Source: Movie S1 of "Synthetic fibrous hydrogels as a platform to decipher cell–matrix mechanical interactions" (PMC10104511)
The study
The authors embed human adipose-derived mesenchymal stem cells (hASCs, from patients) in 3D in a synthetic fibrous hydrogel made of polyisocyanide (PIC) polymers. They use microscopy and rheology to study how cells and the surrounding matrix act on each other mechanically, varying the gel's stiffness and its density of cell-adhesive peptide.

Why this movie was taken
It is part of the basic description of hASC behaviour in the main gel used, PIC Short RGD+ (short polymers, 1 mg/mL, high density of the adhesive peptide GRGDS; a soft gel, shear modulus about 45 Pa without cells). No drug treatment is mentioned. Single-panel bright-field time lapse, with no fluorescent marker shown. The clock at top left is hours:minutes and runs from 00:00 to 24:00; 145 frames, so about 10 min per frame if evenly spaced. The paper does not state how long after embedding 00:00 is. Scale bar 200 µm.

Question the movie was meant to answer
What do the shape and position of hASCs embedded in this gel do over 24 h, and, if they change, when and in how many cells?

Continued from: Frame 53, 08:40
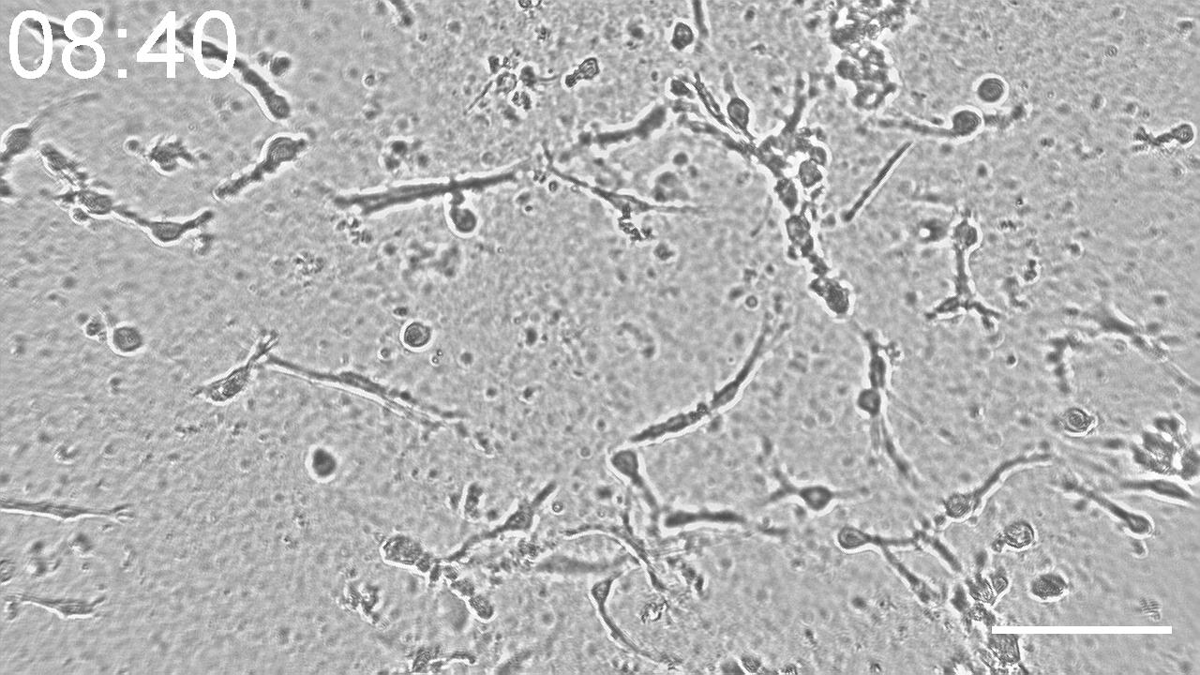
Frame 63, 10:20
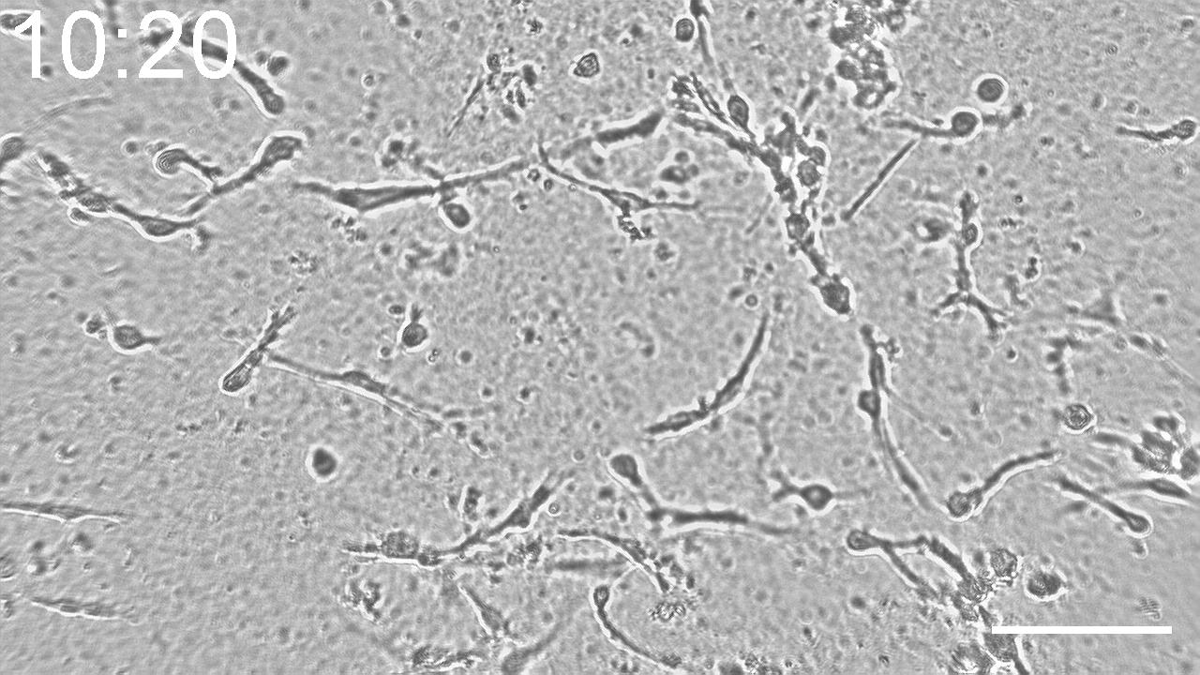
The hASCs are now linking and unlinking along selected axes, and the gel visibly lets go where a link is lost. The central chain's lower end pulls back from the round cell it had touched, and specks beyond that end move about 5 µm away from it, undoing most of their earlier inward displacement. The gradual return suggests that adhesions slipped or were released while the stretched network recovered elastically.

In the upper left, an irregular, bulging cell sends out a single process from about 09:30 and reaches the elongated cell beside it by about 10:20. That cell's own lower process meanwhile grows to the neighbouring chain, while the long tube-shaped cell extends an end toward the group. Fibre guidance or simple proximity could explain this convergence.

Below, the granular cell beside the left-centre spindle withdraws its pointed rear by about 30 µm as its front lengthens past the spindle's end. Its body shifts only about 15 µm while nearby round cells stay put: front adhesion with actomyosin-driven rear release would do this, but it is a small step rather than sustained migration.

Late starters continue. The lone left-hand cell extends again on its usual side, a round cell near the centre grows a short process, and a granular cell at lower left-centre extends a thin one, so recruitment is not finished.

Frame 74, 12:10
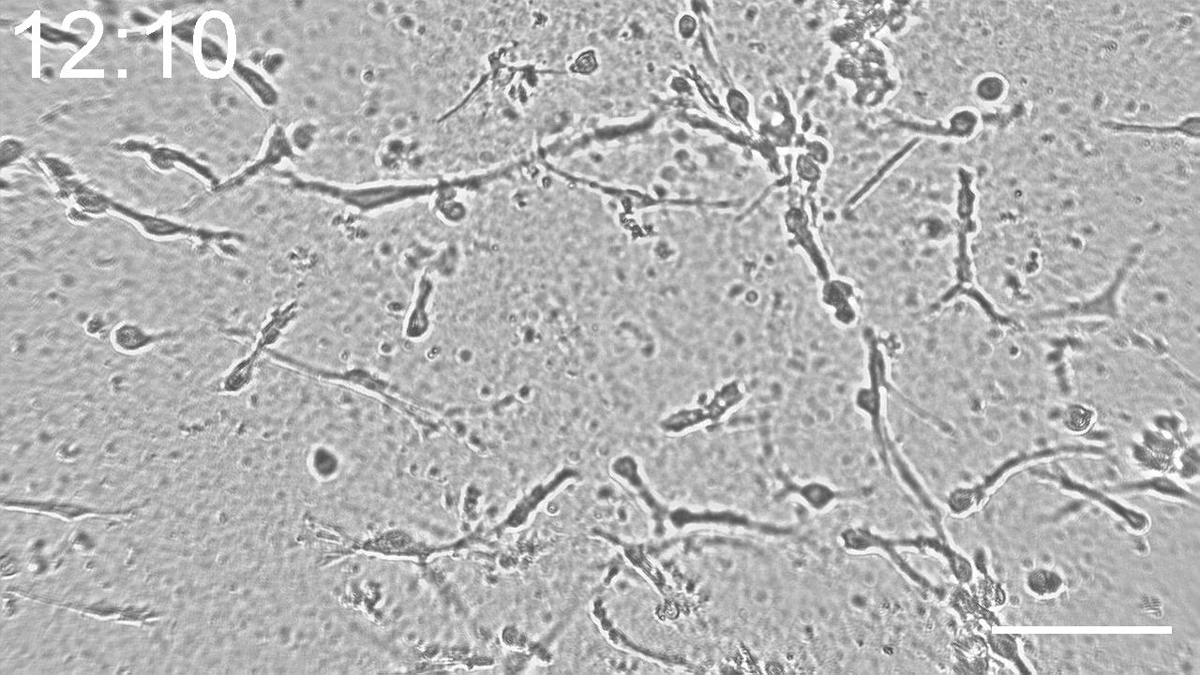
The hASCs keep lengthening, but tension is also being released, and this time the gel shows it. The curved central spindle, which I have been calling the central chain, is about 180 µm long at 10:20. It loses some 55 µm from its upper process by 10:40, almost all in the last 10 minutes. Between 10:20 and 10:40 gel specks beyond its two ends spring away from it, by about 2 µm beyond the upper end and 1 µm beyond the lower, while specks beside it barely move. That pattern is what an elastic network does when a cell pulling along its axis lets go, so adhesion failure followed by actomyosin shortening is well supported. The spindle then changes slowly, reaching about 100 µm with a swollen, knobbly body.

Other contacts advance. The spindle right of centre grows its lower end past the round cell beside it and reaches the lower-right cluster. That round cell's process gains about 55 µm, and a branched spindle in the upper centre nearly bridges to the main cluster. A late starter below it and to the left goes from round to club-shaped, while several lone cells stay round.

At the main cluster's lower tip a second lobe appears by 11:50; bulge or division cannot be told apart. The granular cell whose body had shifted has barely moved since.

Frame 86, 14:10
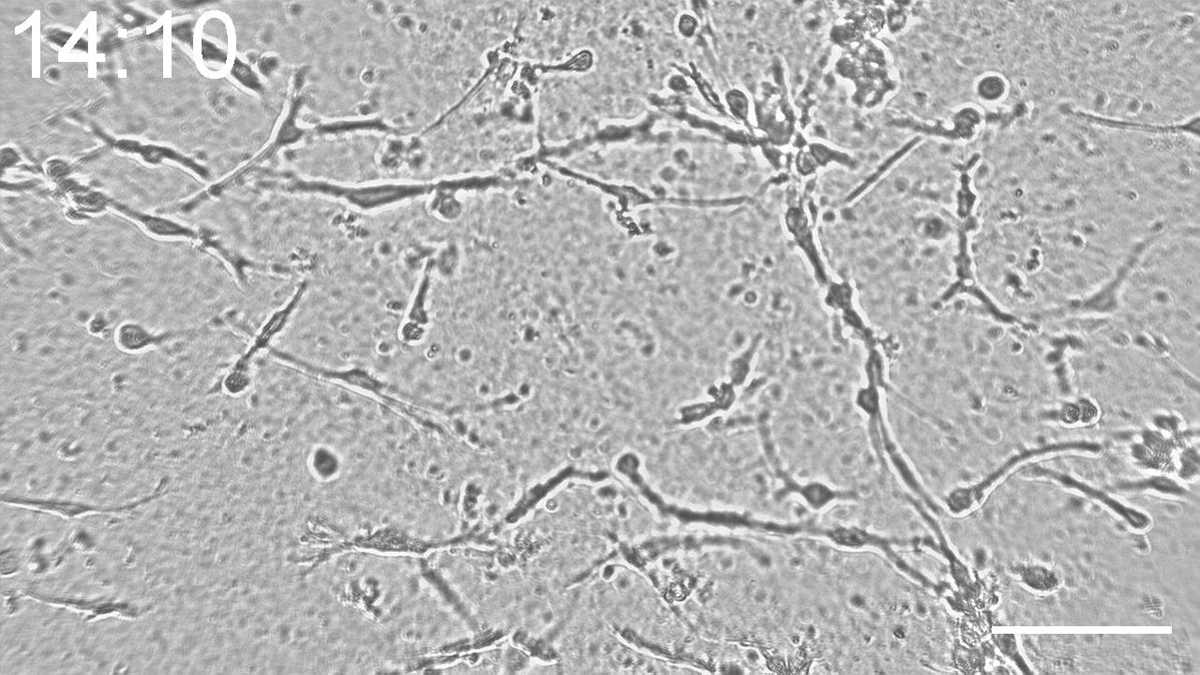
The hASCs are joining short lines into a near-continuous, multicellular network. The two-lobed tip of the main cluster lengthens downward as the upper end of the spindle right of centre grows, closing their gap by 14:10 and making a main line from cluster to lower-right cluster. The lower round cell is joined from both sides: the spindle on its right reaches the next cell by about 12:50, and its left neighbour bridges to it around 13:30. Growth from both sides of a gap is what tension-aligned fibres would favour, but proximity and direct contact remain possible.

Recruitment can still be fast. In the upper left, a round cell becomes a spindle about 95 µm long, mostly by 13:10, while its irregular neighbour extends a process upward. The central spindle that recoiled earlier regrows a thin upper process, and specks beyond that end begin to move back toward it, by about 2 µm, so losing that attachment ended neither its spreading nor its pulling.

At right, a round cell becomes two adjoining round bodies by about 13:10, possibly a division, though without chromatin a large bulge is not excluded. A few lone cells remain round.

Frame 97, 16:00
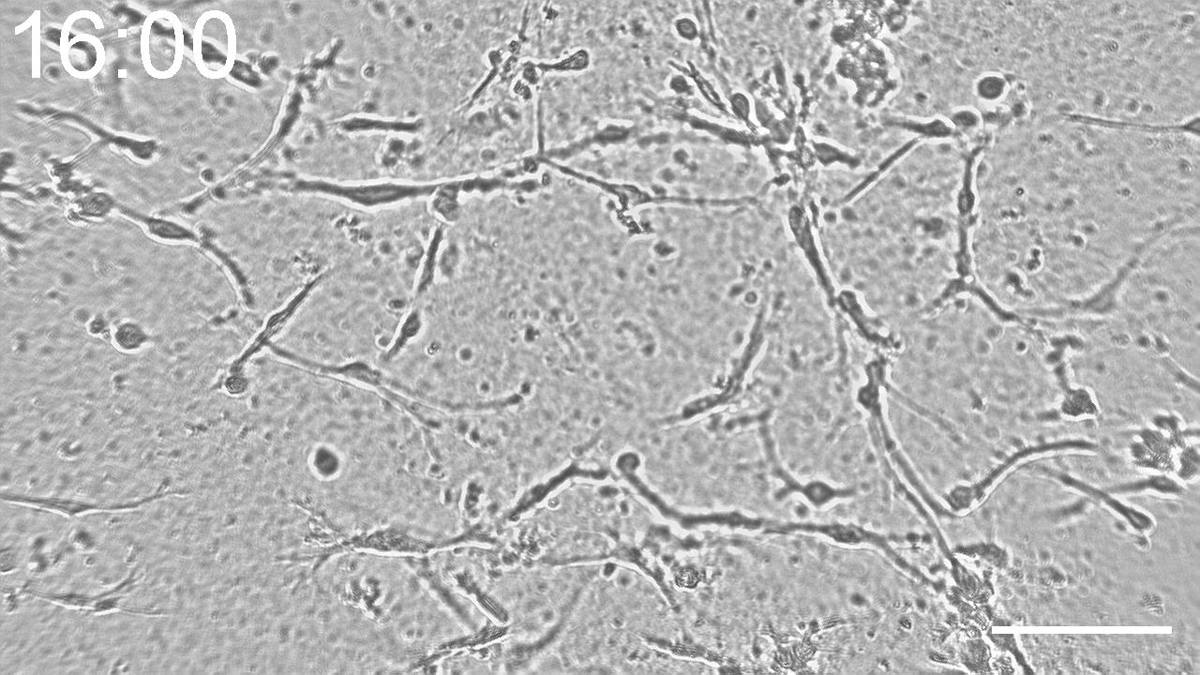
The network keeps its main lines while hASCs join and leave it, and one cell shows the most complete translocation so far. The lone oval cell beside the lower-right cluster points toward the cluster by about 14:30 and stretches that way. By 16:00 its main body has moved roughly 60–70 µm to the cluster's edge, while a small dark remnant stays near its starting place from about 15:20. Front adhesion with actomyosin contraction of the rear would explain this, with part of the rear torn off or left attached to the gel, though the cluster may also be pulling the cell in, directly or through the fibres.

Other cells lengthen in place: the club-shaped late starter becomes a spindle of about 150 µm and reaches the round cell above it, while the knobbly central cell draws out to about 170 µm. Links also fail. In the upper left, a short spindle separates from its branched neighbour, which lengthens upward. The lone round cell on the left withdraws the process it had held, with changes in length, since about 12:00, and is round by 15:20.

The paired round bodies at right become one compact mass by 14:50, weakening my division reading, though overlapping daughters remain possible.

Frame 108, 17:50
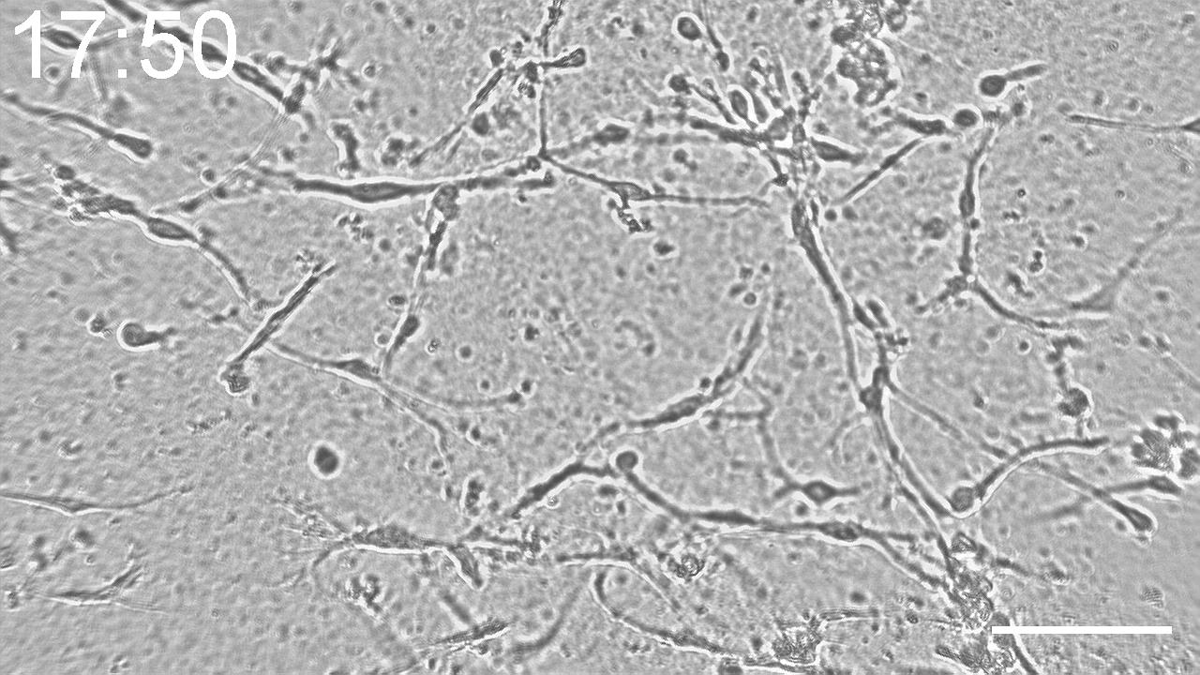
The hASCs are closing the remaining gaps in their network, and one shows that a committed axis can be dismantled and rebuilt. The short spindle in the upper left, already detached from its branched neighbour, collapses into a knobbly body by 16:40–17:00 and then re-extends almost at right angles by 17:30. Probably its end adhesions were released, actomyosin drew the body in, and new protrusions found hold elsewhere.

The knobbly central cell, which had recoiled at 10:40, grows its lower end by roughly 90 µm, mostly after 17:10, and reaches the lower chain. At its other end gel specks move about 3 µm toward it over the same interval, so it is again pulling on the matrix. Left of centre, a spindle's lower end meets the bipolar cell below by about 17:00–17:10, and another junction forms with the branched upper-left cell.

The lone round cell on the left extends a tail around 16:10–16:30, rounds up by 17:00, then tries again on the same side by 17:30. It has used that side in every main attempt since 03:20, perhaps following fibres it displaced earlier, or a retained polarity. At upper right, a still-round cell sends out its first long process by 17:50.

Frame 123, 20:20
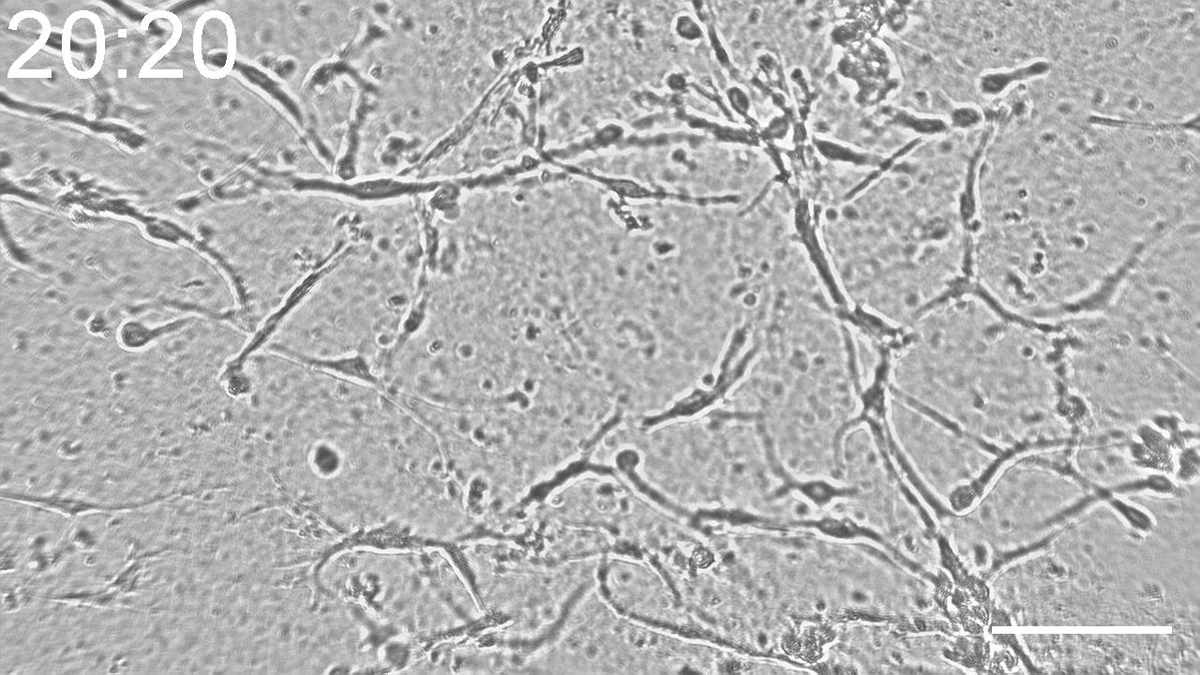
The network is now mostly exchanging links among hASCs that have already spread, and fast loss still competes with slow growth. The knobbly central cell releases its upper end first: between 17:50 and 18:00 that tip shortens by some 30 µm or more, and gel specks beyond it spring about 1.4 µm away, after moving steadily toward the cell for hours. As at 10:40, this fits failure of a loaded adhesion followed by recoil. Its lower end then leaves the lower chain, shortening by roughly 50 µm by 18:20, but here specks show no outward spring and soon move toward the cell, so this loss looks more like active withdrawal. The upper end afterwards regrows as a fork.

In the upper left, a spindle grows steadily down to the long tube-shaped cell, arriving by about 19:30. The knobbly cell beside it also shifts down to that cell and is stretched into a link with its branched neighbour by 20:20. At right, a process extends toward the lower-right cluster, and the main chain and the branched cell beside it nearly close their gap.

The left-hand round cell's latest tail persists for over two hours, its longest unbroken attempt in recent hours, though it shortens slowly after about 18:40. The lone dark round cell below remains unspread.

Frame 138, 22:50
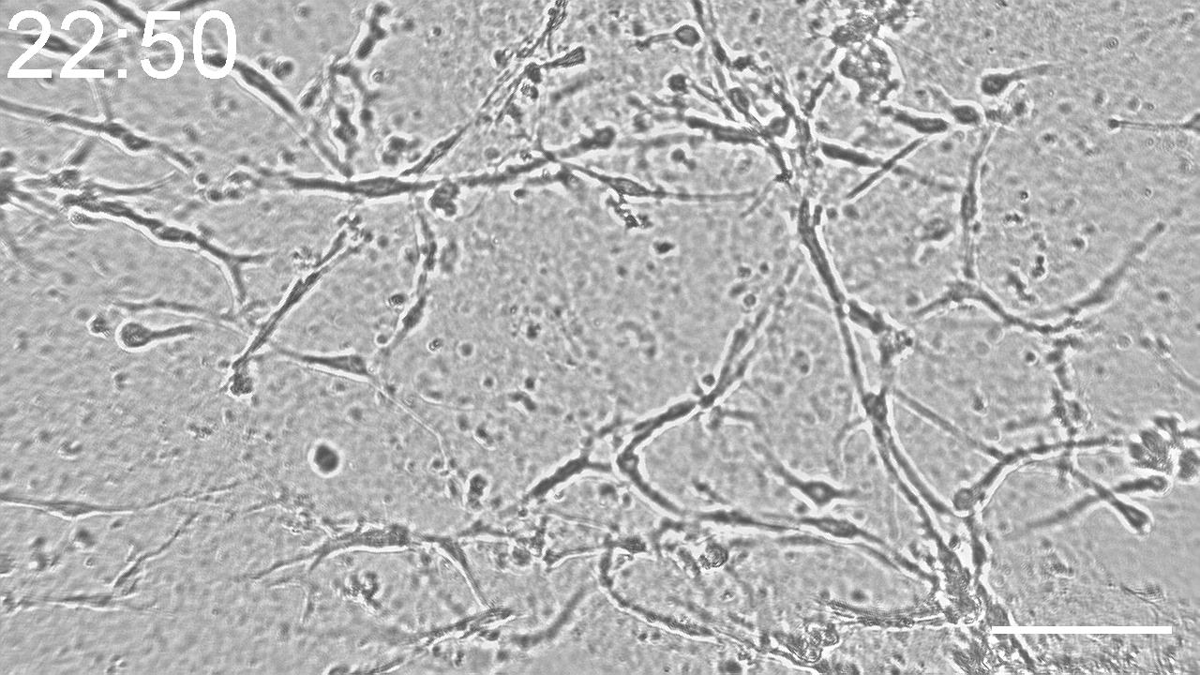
The hASCs keep trading links within the network, and a cell's direction of probing persists even when its adhesion does not. The lone round cell on the left shortens its tail by 20:40 and is round at 21:10, then extends again on the same side by 21:40 and keeps lengthening. A tail held for two hours was therefore still not secure; displaced fibres or retained cell polarity could both explain the repeated direction.

The forked, once-knobbly central cell regains its lost link: its lower end reaches the lower chain by about 21:40, and the chain's round cell there flattens into an angular junction by 22:20–22:50. Gel specks beyond that junction move another 1–2 µm toward it, consistent with tension from several sides. The cell's upper end also lengthens toward the main chain, and a stub from that chain grows out to meet its tip by about 22:30.

In the upper left, the long tube-shaped cell's left-hand process loses its far end around 21:40 and leaves beads, probably after release or breakage. Meanwhile a nearby spindle grows about 50 µm toward that area, mostly after 22:20, and another cell branches at its bend. The dark round cell remains unspread.

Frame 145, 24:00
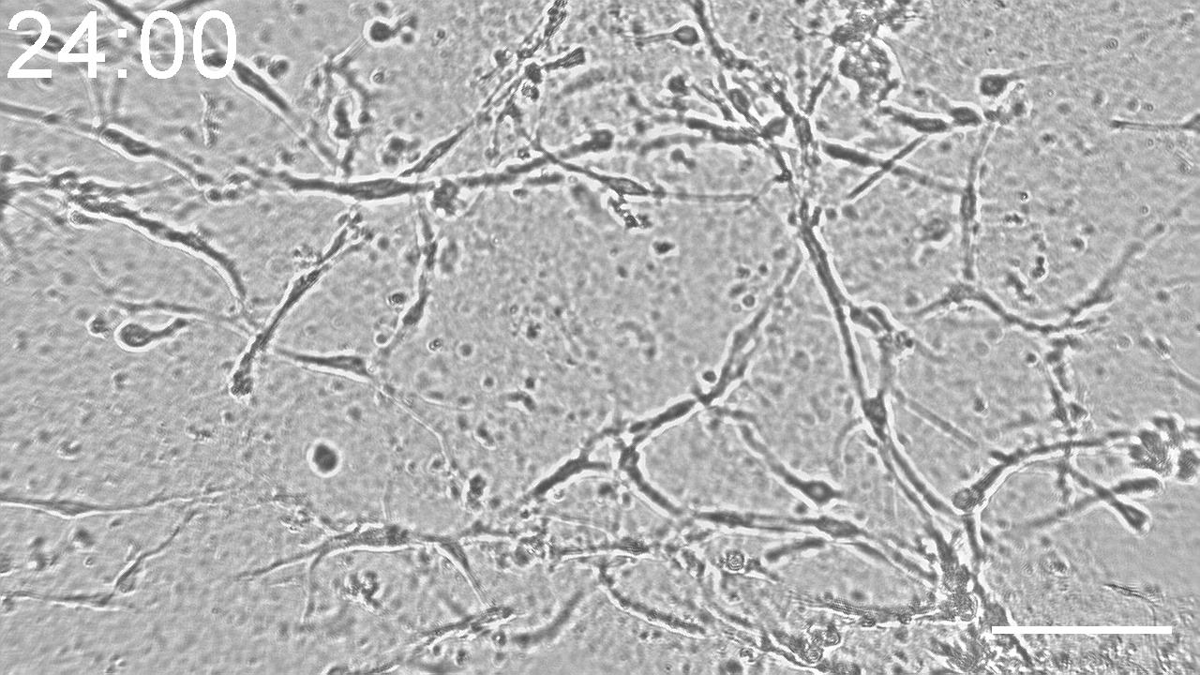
The hASCs end the day still trading links, and a central loop closes. The forked central cell's upper process reaches the main chain by about 23:20–23:40, even though the chain's own stub, which had met its tip, withdraws by then. Inside that loop, the small spindle extends its long process roughly 40–50 µm until, by about 23:50–24:00, it appears to join a stub on the forked cell. Its opposite process shortens, as expected if the better-anchored end wins. Below, another process emerges beside the lower chain after about 23:20.

Losses continue: at the top left, an elongated cell draws up into a compact, nearly round body with a thin process, through released adhesions or possibly rounding for division. The new branch at the upper-left cell's bend has gone, so it was only a probe. The left-hand cell's tail shortens and curls, and the dark round cell never spreads.

Over 24 h, then, nearly all hASCs in view went from round to elongated and linked, starting at different times, mainly from about 2 h. Bodies mostly stayed near their starting positions. Displaced gel specks support matrix pulling from the first hours onward; stiffening remains only a probable partner, since shapes and displacements do not report modulus.

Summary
HASCs in this gel probably spread by pushing actin-driven protrusions through the pores, anchoring them through integrin–RGD contacts and pulling with actomyosin; the gel's strain-stiffening would then reward firm pulling. Adhesions and stiffness are not visible, but specks embedded in the gel show that it is displaced. At 00:00 nearly all cells are round. Over the first hour a few extend and withdraw short points within about 10 minutes. From about 02:00 to 06:00 many cells make longer-lasting processes, starting at different times. Meanwhile specks on the two sides of the main cluster converge by about 17 µm (00:40–06:00), and specks beyond one end of the central spindle are drawn in by about 11 µm. By 07:00–09:00 several cells have lost side branches and become spindles, some over 150 µm long, which suggests that the best-held axis wins. From about 10:00 to 16:00 neighbours join into multicellular lines, and gaps often narrow from both sides. After 16:00 the main lines persist while individual links form, fail and re-form. When the central spindle's upper tip snaps back (10:40 and 18:00), the gel beyond it springs away by 1–2 µm, as expected if a loaded adhesion fails. At 24:00 most cells belong to a branched network.

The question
The movie answers the shape question clearly and the position question partly. Nearly all hASCs go from round (00:00) to elongated, branched and linked. Counted by eye, about a third have a clear process at 03:20, some eight or nine lone cells are still round or compact at 08:40, about five at 16:00, and only one clearly never spreads by 24:00. A near-continuous network exists at 16:00 and persists. Onset is staggered, mainly from about 2 h, with late starters beyond 12 h. Most bodies stay near their starting places. Two clear exceptions are a cell at the upper edge whose body moves about 60 µm between 00:30 and 01:30, and one that moves 60–70 µm to the lower-right cluster between 14:30 and 16:00, leaving a small remnant. Exact fractions and migration are uncertain because cells overlap, leave focus and were not all tracked.

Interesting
1. The lone round cell on the left re-extends a tail on the same side at least seven times after retracting it (first at 03:20, last from 21:40 to the end). Displaced fibres or retained polarity could act as a memory. The repetition is clear, the cause unknown. Test: image labelled fibres and a polarity marker, and ablate the fibres in that track.

2. The central spindle releases abruptly at 10:30–10:40 and 17:50–18:00 and later reconnects. Gel recoil away from the released end makes adhesion failure under load likely. The 18:00–18:20 loss of its lower end shows no such recoil and looks like active withdrawal, so links may be lost in two ways. Test: laser-cut processes, inhibit myosin with blebbistatin, and image adhesions with beads in the gel.

3. Onset varies by many hours, and one dark round cell left of centre never spreads. This could reflect cell state, local ligand or fibre density, or death. The variation is certain, its cause is not. Test: add a viability dye, measure local stiffness around early and late cells, and vary RGD density.

